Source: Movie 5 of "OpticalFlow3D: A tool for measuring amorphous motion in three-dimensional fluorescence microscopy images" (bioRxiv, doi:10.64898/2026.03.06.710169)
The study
The authors present software that calculates a 3D motion vector at every voxel of a fluorescence time-lapse from intensity changes in space and time, without segmenting or tracking objects. They test it on examples from single cells to embryos.

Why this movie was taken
It is the example of full 3D flow analysis in a cell undergoing division. MDCK-II cells (dog kidney epithelial line), with no drug treatment, were transfected with Halo-LifeAct (actin, JF646 dye) and mApple-H2B (histone, marks chromatin) and imaged by lattice light-sheet microscopy. Three matching 3D views of a cropped region: left, fluorescence (actin white, H2B blue); middle, actin flow magnitude from 0 (dark blue) to 1.25 µm/min (yellow); right, vertical flow angle φ, from -90 to 90 degrees (green down, magenta up). Flow is calculated from the actin channel only; low-confidence voxels are masked out. One volume per minute; clock is HH:MM, 00:03 to 01:14; grid spacing 5 µm.

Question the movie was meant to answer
How do the amount and the vertical direction of actin flow behave, over time and across the cell, as it divides?

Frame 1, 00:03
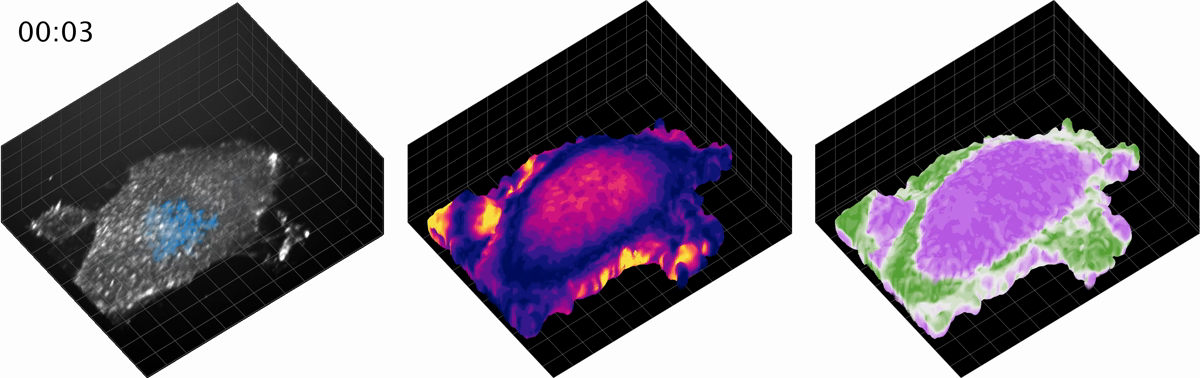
This MDCK-II cell, a kidney epithelial cell, appears to be entering mitosis, and its actin is already moving as if the cell were starting to round up. LifeAct marks filamentous actin, which here lies in the cortex beneath the membrane, in bright dots over the upper surface that are probably microvilli, and in protrusions at the margin. H2B marks a ragged, clumped chromatin mass, which suggests condensed chromosomes in prophase or prometaphase, not yet aligned on a plate. In other animal cells, mitotic entry loosens adhesions while RhoA-driven myosin tension and osmotic pressure round the cell; a contractile ring later cuts it in two. The experiment asks how fast actin moves, and whether up or down, through these shape changes.

The cell is still spread and angular. Actin over its broad central dome moves upward almost uniformly, at moderate speed, while much of the surrounding skirt moves slowly and downward. This would fit a cell body gaining height as its margins thin. The fastest flow is confined to patches at the margin and in the small actin-rich structure beside it, probably protrusions extending or retracting. Because flow is computed from intensity changes, actin assembly or loss could also contribute.

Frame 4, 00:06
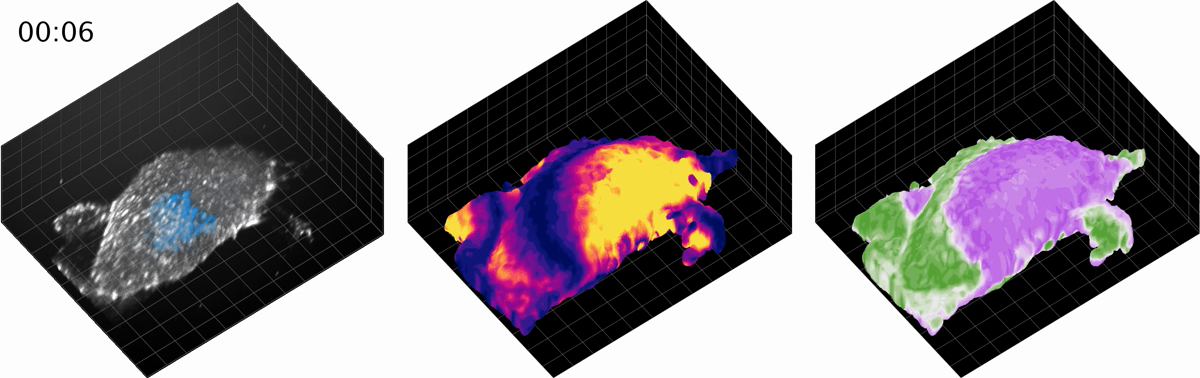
The cell's shape change has become lopsided: one half of the cortex is now rising quickly while the opposite end sinks. Over three minutes, actin flow first strengthens modestly along the crest of the dome, then concentrates toward the end bordering the scattered actin-rich patches, where much of the surface reaches at least 1.25 µm/min, the top of the scale. Upward flow there now extends down to the margin, but at a shallower angle, so the cortex is also moving sideways. The patches beside it shrink and become more isolated. This end is probably losing adhesion and being pulled up and inward by cortical myosin tension.

The other end stays spread and angular, its actin moving downward and gaining speed near the corner. A slow band between the halves marks the reversal, consistent with uneven rounding or a tilt of the whole cell. H2B still shows clumped chromatin without a clear metaphase plate, so this flow precedes chromosome separation.

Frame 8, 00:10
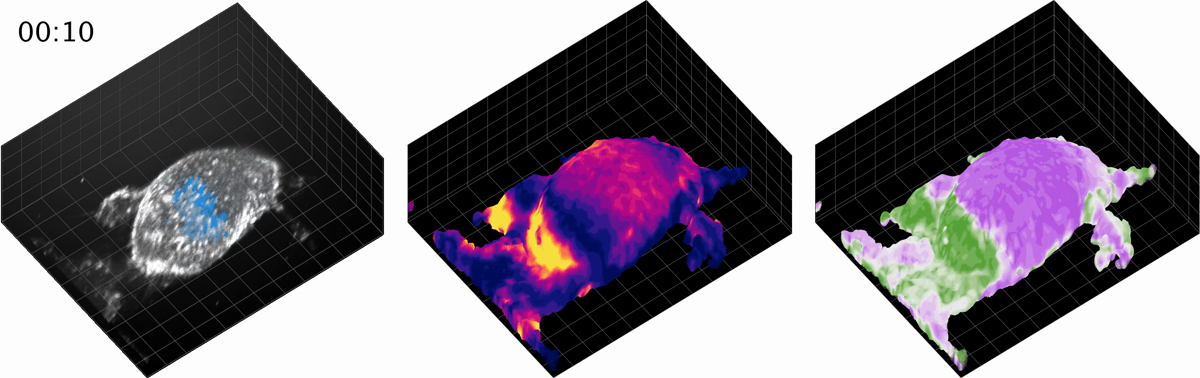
The cell has now rounded from an angular sheet into a compact ovoid, and the spread end has pulled in after the first end moved. Fast upward flow over the rising half still saturates the scale at 00:07, then fades to moderate speed by 00:10, although its direction stays upward. At the other end, steep downward flow accelerates by 00:07, stays fast through 00:08, then narrows to a band against the shrinking cell body. This staggered timing makes a rigid tilt of the whole cell less likely than one end detaching after the other.

Where that end withdrew, scattered LifeAct patches remain with slow, mixed-direction flow, probably retraction fibres or adhesion remnants; a neighbour's edge is possible. The downward signal probably reflects cortex collapsing as the edge recedes. LifeAct brightens along the cell outline, consistent with actin gathering into a stiffer mitotic cortex. H2B changes from a roughly equal-sided clump at 00:06 to a mass about one and a half times as long as wide, so chromosomes may be starting to gather along one plane; there is no separation.

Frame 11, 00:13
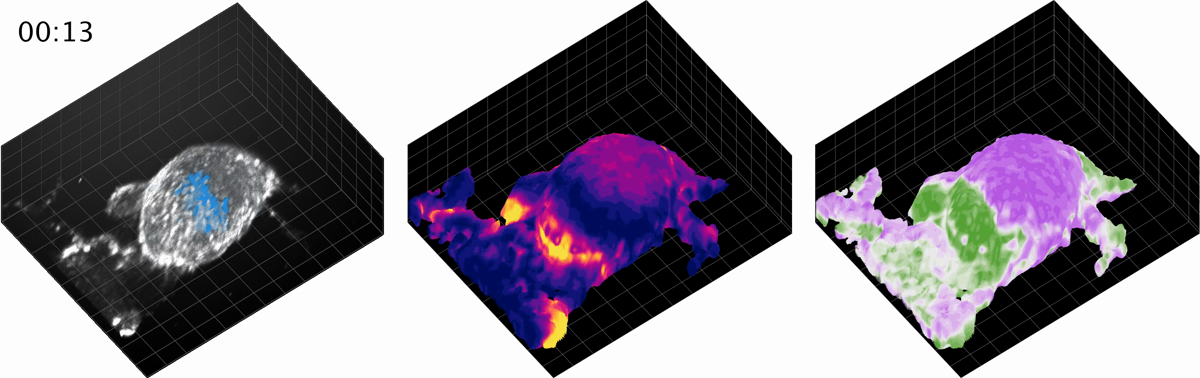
The cell is finishing its rounding rather than starting a new movement: its outline becomes shorter and taller, and its cortex slows. Actin over the dome still flows steeply upward, but at 00:13 the speed is moderate at the crest and low along the flank. At the withdrawn end, cortical actin still flows downward, while its fastest zone shrinks from a broad patch to a thin, broken band near the base. This is probably the last margin being drawn in as cortical tension approaches balance with internal pressure. Short LifeAct spikes now project from the base, probably retraction fibres, which in other cells keep a rounded mitotic cell anchored.

Beyond that end, actin patches brighten and spread, and one reaches top speed with mixed flow directions. Such growth fits a neighbour's ruffling edge better than the passive adhesion remnants I favoured earlier. H2B remains one ragged, elongated mass, possibly congressing, with no separation.

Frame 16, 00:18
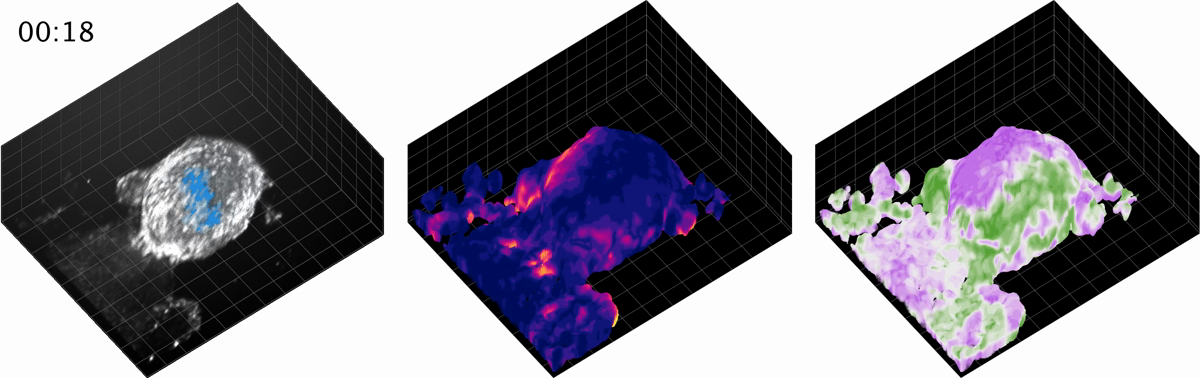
The cell reaches a compact mitotic shape, still slightly oval in this view, and its cortical actin becomes mostly slow, as expected when cortical tension and internal pressure come close to balance. The slowing is staggered: the dome quiets first, while the base of the withdrawn end flares again around 00:15 before fading to a few patches by 00:18. LifeAct shows a short basal tail shrinking at that end, so the last attached margin is probably being reeled in.

The vertical pattern also reorganises. The end-to-end split becomes top over flank by 00:15, with the crest rising and the flank sinking, which fits a late gain in height. By 00:18 downward flow has climbed over much of the dome, but slowly. Only a narrow upward strip along one side speeds up, perhaps a small shift of the rounded cell.

H2B narrows into a bar about twice as long as wide from 00:15. This is probably the chromosomes congressing to a metaphase plate seen obliquely. Beyond the cell, the actin patches dim and one opens into a ring-like outline, supporting a remodelling neighbour edge.

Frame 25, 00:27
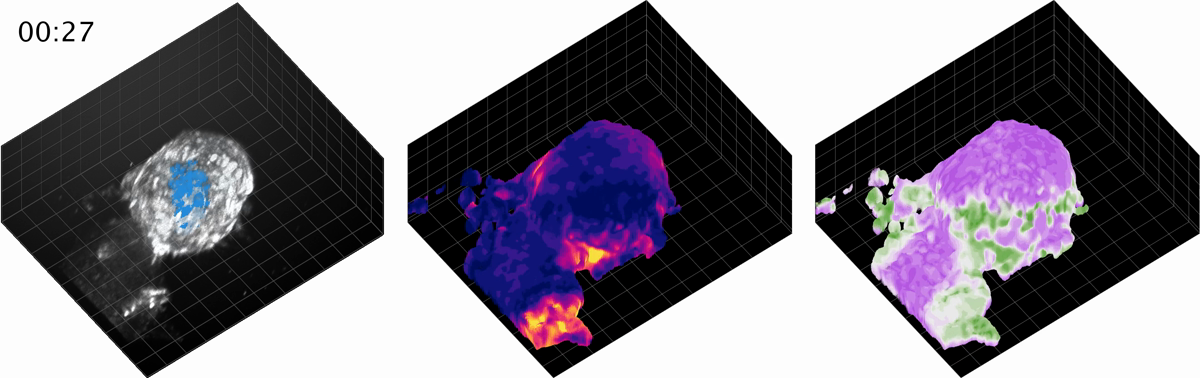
The rounded cell appears to shift or roll briefly, then settle into a more symmetric metaphase-like shape. From 00:20 to 00:22, cortical actin speeds up on both flanks, rising on one and sinking on the other, with a slow band between them. That paired reversal suits rotation of an already round cell better than further rounding. The sinking flank slows by 00:24, while a narrow strip on the rising flank flares once more at 00:24–00:25 before it too quiets. Upward flow meanwhile spreads slowly over nearly the whole dome, leaving mixed directions around the lower flank. This probably reflects a slight gain in height, as the outline changes from oval to nearly circular.

The H2B bar becomes steeper and broader over the same minutes, so the metaphase plate may be turning more face-on through spindle or whole-cell rotation, but it stays undivided. LifeAct becomes patchier over the cortex, and a short basal spike persists toward the neighbour; fast flow at 00:27 near that base may be local adhesion remodelling.

The neighbour's ring-like edge collapses into a bright clump, whose fast, largely sideways flow fits a folding ruffle.

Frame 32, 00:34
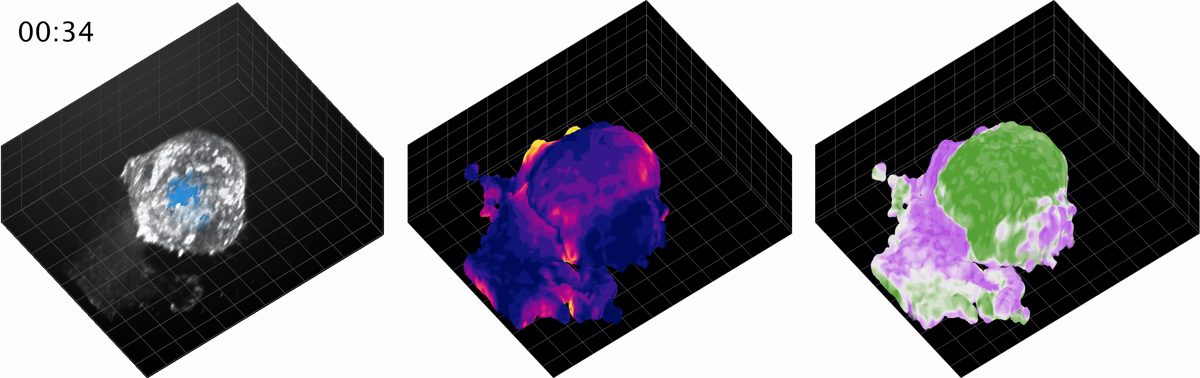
The round cell is probably close to the metaphase–anaphase transition, and its cortex switches from gaining to losing height. Downward actin flow starts as a band on the lower flank, spreads over the dome from 00:31 and covers nearly all of it by 00:34. The reversal is slow at first; only at 00:34 does the dome speed up to moderate flow. Fast flow on the opposite basal flank, partly upward, peaks around 00:31–00:32 and fades, so cortical movement is local rather than uniform.

H2B chromatin is still an elongated plate at 00:32, then its bright part looks more compact at 00:33–00:34. A fainter patch remains at its lower end at 00:34, in line with the plate's earlier long axis. It is more likely the end of the same plate, partly hidden behind bright cortical LifeAct, than separated chromatids; a plate turning in this view could also shorten it. A corner already present on one side of the cell sharpens into an angular shoulder with upward flow, saturating the speed scale at its edge. A sinking dome beside an advancing shoulder could reflect early elongation, but a bleb or rolling remains possible. No furrow is evident.

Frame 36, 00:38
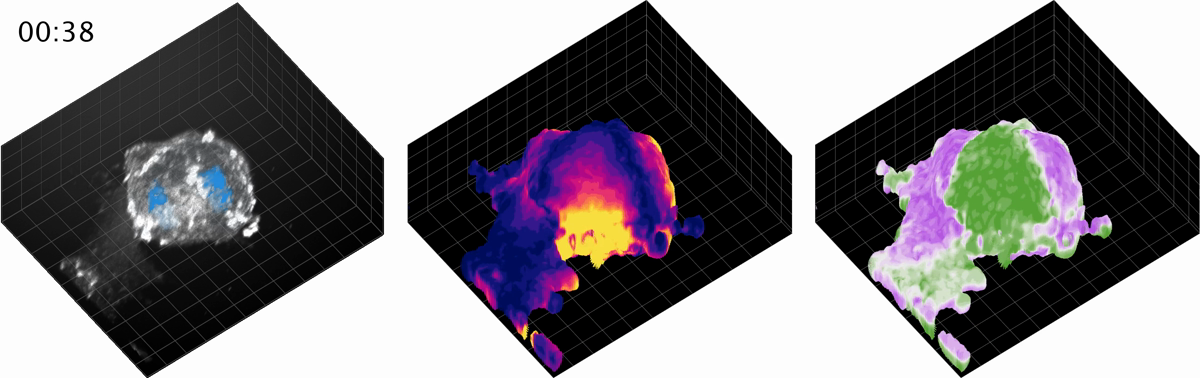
The cell is in anaphase, and its cortex is reorganising around the division plane. H2B chromatin broadens across the former plate at 00:35, then splits into two masses that are distinct by 00:36 and about half as far apart again by 00:38. They move roughly at right angles to the long axis of the earlier bar, which confirms that it was a metaphase plate seen obliquely. The cell begins to widen along the line of separation, as expected of anaphase elongation.

Downward actin flow, which covered the dome, narrows to a central sector between the chromatin masses, while upward flow broadens over the far polar side and persists on the other. Speed grows from a small patch on the lower flank at 00:35 to a broad equatorial zone saturating the scale by 00:38, where flow near the base turns more sideways. The near flank also flattens. This probably marks furrow onset: in other cells, the RhoA activator Ect2 moves to the spindle midzone at anaphase and induces a local actomyosin ring [PMC3763371], whose contraction pushes cytoplasm toward the poles. Ingression looks one-sided so far, and LifeAct shows no distinct ring.

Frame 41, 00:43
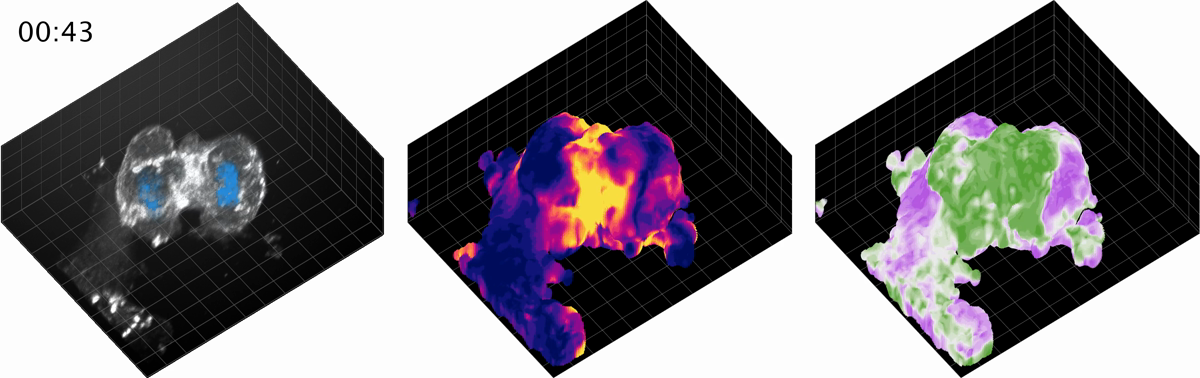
The cell is now in cytokinesis: its equatorial cortex pinches inward between the separated chromatin masses. The near, basal flank that flattened first is notched by about 00:40, and the opposite side indents by 00:42, so the cell becomes two-lobed with ingression led from one side. LifeAct gathers into a bright band between the H2B masses from 00:40, consistent with the contractile ring that was not distinct before, although cortex folding into the cleft could add to that brightness.

Actin flow follows the furrow. The saturated zone leaves the base, climbs, and narrows by 00:43 into a downward-moving strip reaching the crest. This fits myosin-driven constriction drawing the upper cortex in and down. The polar flanks keep rising, with brief fast patches around 00:39–00:41, probably as displaced cytoplasm inflates the lobes; a rounded bulge on one may be a pressure-relieving bleb. By 00:43 slow downward flow spreads onto one daughter, so the flow pattern is becoming less symmetric.

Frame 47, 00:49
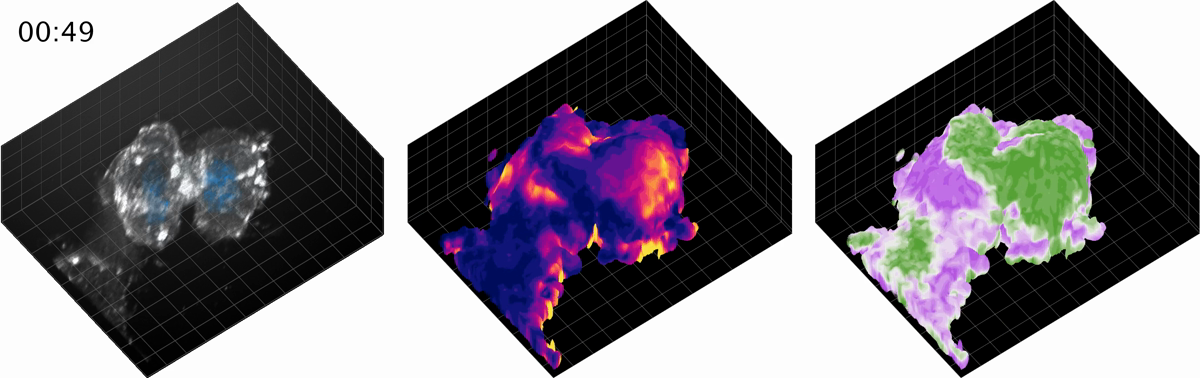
The furrow has largely finished its fast constriction, and cortical movement passes from the division plane to the daughters. Between 00:43 and 00:45 the saturated equatorial zone thins to an upper strip; by 00:46 most of the cleft is slow. LifeAct stays bright in a short bridge between the lobes, probably the compacted ring and new cell–cell contact, but complete separation cannot be judged here.

Both daughters start to sink, but only one keeps going. In one, fast downward flow spreads from the furrow side over the dome by 00:47, then concentrates toward its outer side by 00:49, where the margin turns angular and spiky. This probably marks height loss and early respreading as mitotic tension relaxes. The other, beside the neighbour, sinks over most of its dome at 00:46–00:47, with a fast patch, but its flank then reverses upward by 00:49 while only its crest still sinks. It is not yet flattening steadily, perhaps because the pair shifts or its contact with the neighbour changes.

The H2B masses stop separating and draw closer from 00:45, by roughly a sixth in this view, which suggests the daughters recoil toward each other or turn. They also become fainter and more diffuse, consistent with telophase decondensation, although bleaching or overlying actin could contribute to the dimming.

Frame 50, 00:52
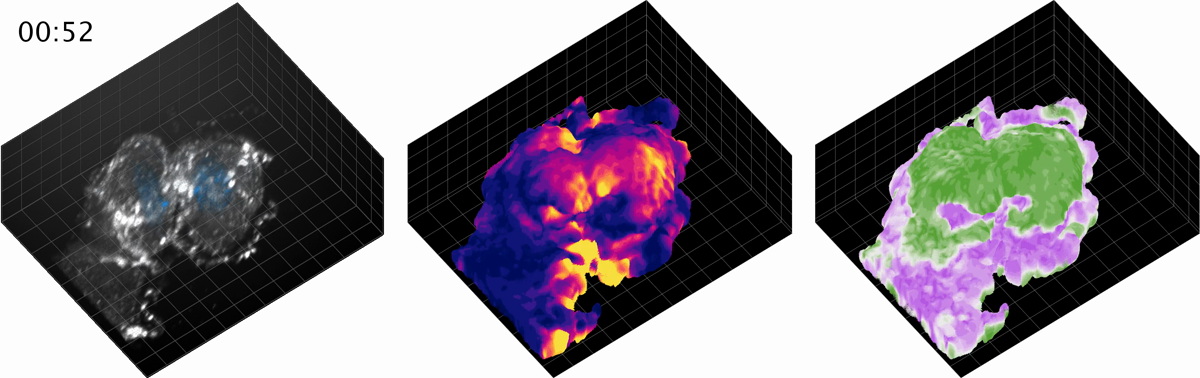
Both daughters are now losing height and starting to respread, as the neighbour-side one resumes its interrupted sinking over these three minutes. In the first daughter, downward actin flow accelerates to saturation over the outer dome by 00:51, then eases. Across the other, downward flow advances from the cleft side and covers most of the dome by 00:52, replacing the upward flow seen at 00:49, mostly at moderate speed. This uneven sinking probably reflects each daughter relaxing its mitotic cortical tension and rebuilding adhesions. The H2B masses keep drawing closer in this view, so the daughters may be settling toward their shared contact or turning as they flatten.

As the domes sink, the basal rim flows upward and widens, with LifeAct spots along it. That pairing fits cytoplasm and cortex moving outward to thicken a spreading margin, although new actin assembly could also register as flow. The fastest basal flow lies below the cleft, where the daughters' and neighbour's margins come together, perhaps forming contacts. LifeAct remains bright between the daughters, and patches of fast flow reappear along the cleft by 00:52, probably from remodelling of the new junction or bridge; abscission cannot be judged.

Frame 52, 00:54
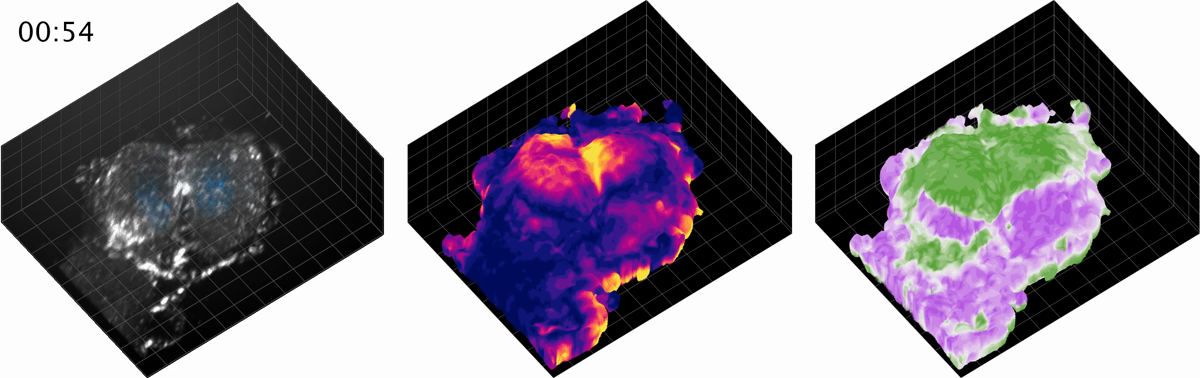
The daughters keep respreading, but the sinking now concentrates on their far upper surfaces while their near flanks rise. Downward actin flow retreats from the near side of both domes. Upward flow replaces it first across the first daughter's near flank at 00:53, then widens on the other, with a slow band marking the reversal. The first daughter's fast outer zone fades by 00:53, while speed builds over the other's upper dome and saturates in a wedge at the top of the cleft. The two lobes merge into a lower, broader outline, so asymmetric flattening, with cytoplasm and cortex moving toward the near margin, is likelier than a roll alone.

That margin advances below the cleft and narrows its gap with the neighbour. By 00:54 its fastest flow is confined to small lobes at the edge, probably protrusions, with LifeAct aligned along the rim. LifeAct between the daughters narrows into a line with a bright spot, consistent with a forming junction and a remaining bridge.

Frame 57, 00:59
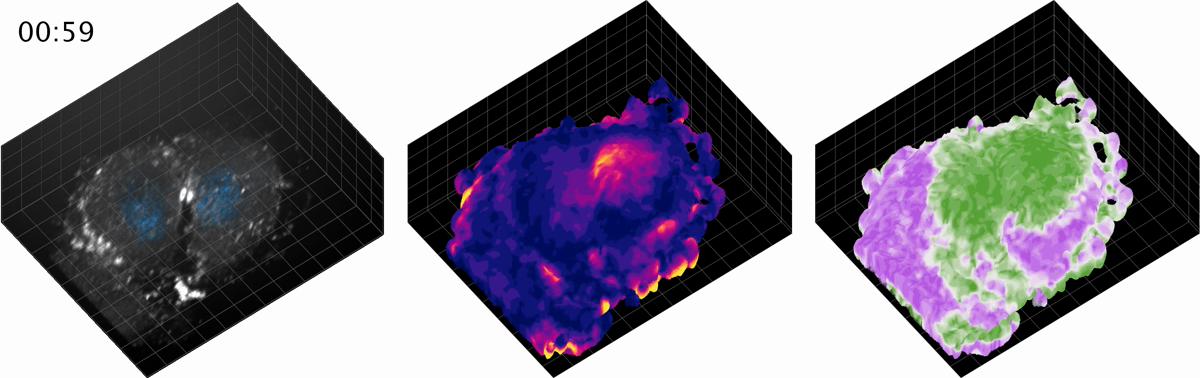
The daughters complete their fastest sinking and settle into a broad, low pair. Downward actin flow peaks at 00:55–00:56, saturating the scale along the upper cleft and the neighbour-side dome. That dome then slows, leaving by 00:59 one fast patch on the first daughter's dome beside the cleft. The two lobes merge into a gently curved mound while the margin spreads, adding protrusive lobes and narrowing the gap with the neighbour. This supports respreading as mitotic tension relaxes.

Downward flow also extends down the cleft from 00:55, splitting the rising near flanks. It then widens over the neighbour-side daughter, whose outer flank rises slowly, so sinking centres with rising rims fit outward redistribution better than the near-margin bias noted at 00:54.

H2B masses look broader and rounder, consistent with reforming nuclei, and move about a quarter farther apart, reversing their earlier approach, as expected if each daughter spreads outward. They also brighten again, so the earlier dimming was not bleaching alone. LifeAct keeps a bright spot between the daughters, possibly the bridge or junction, above a dim gap. A clump brightens at the cleft's base by 00:59, probably where their margins meet the neighbour; abscission remains unresolved.

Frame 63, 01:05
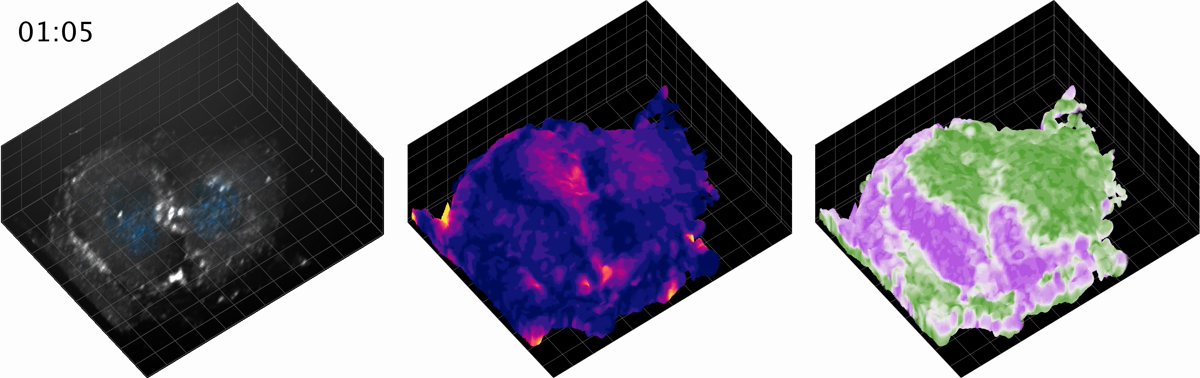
The daughters are still flattening, but more slowly, and their cortices now move as a matched pair. The last fast downward patch on the first daughter fades by 01:01. By 01:05 actin sinks at low to moderate speed over both upper domes, with a slower band between them. Near flanks on both daughters rise from 01:00, and the downward flow in the cleft shrinks to a narrow tongue. This brings back the near-side bias I discounted at 00:59, so cytoplasm and cortex are probably shifting toward the near margin as well as outward; a slight roll of the pair remains possible. Below the rising flanks, much of the near rim sinks slowly, perhaps as it thins.

Actin remodelling shifts toward the contact. The LifeAct spot between the H2B masses becomes a cluster of puncta, and moderate flow lines the cleft, fastest at its base around 01:02. The basal clump meanwhile breaks up. This fits junction building between the daughters, though bridge remnants could contribute and abscission remains unresolved.

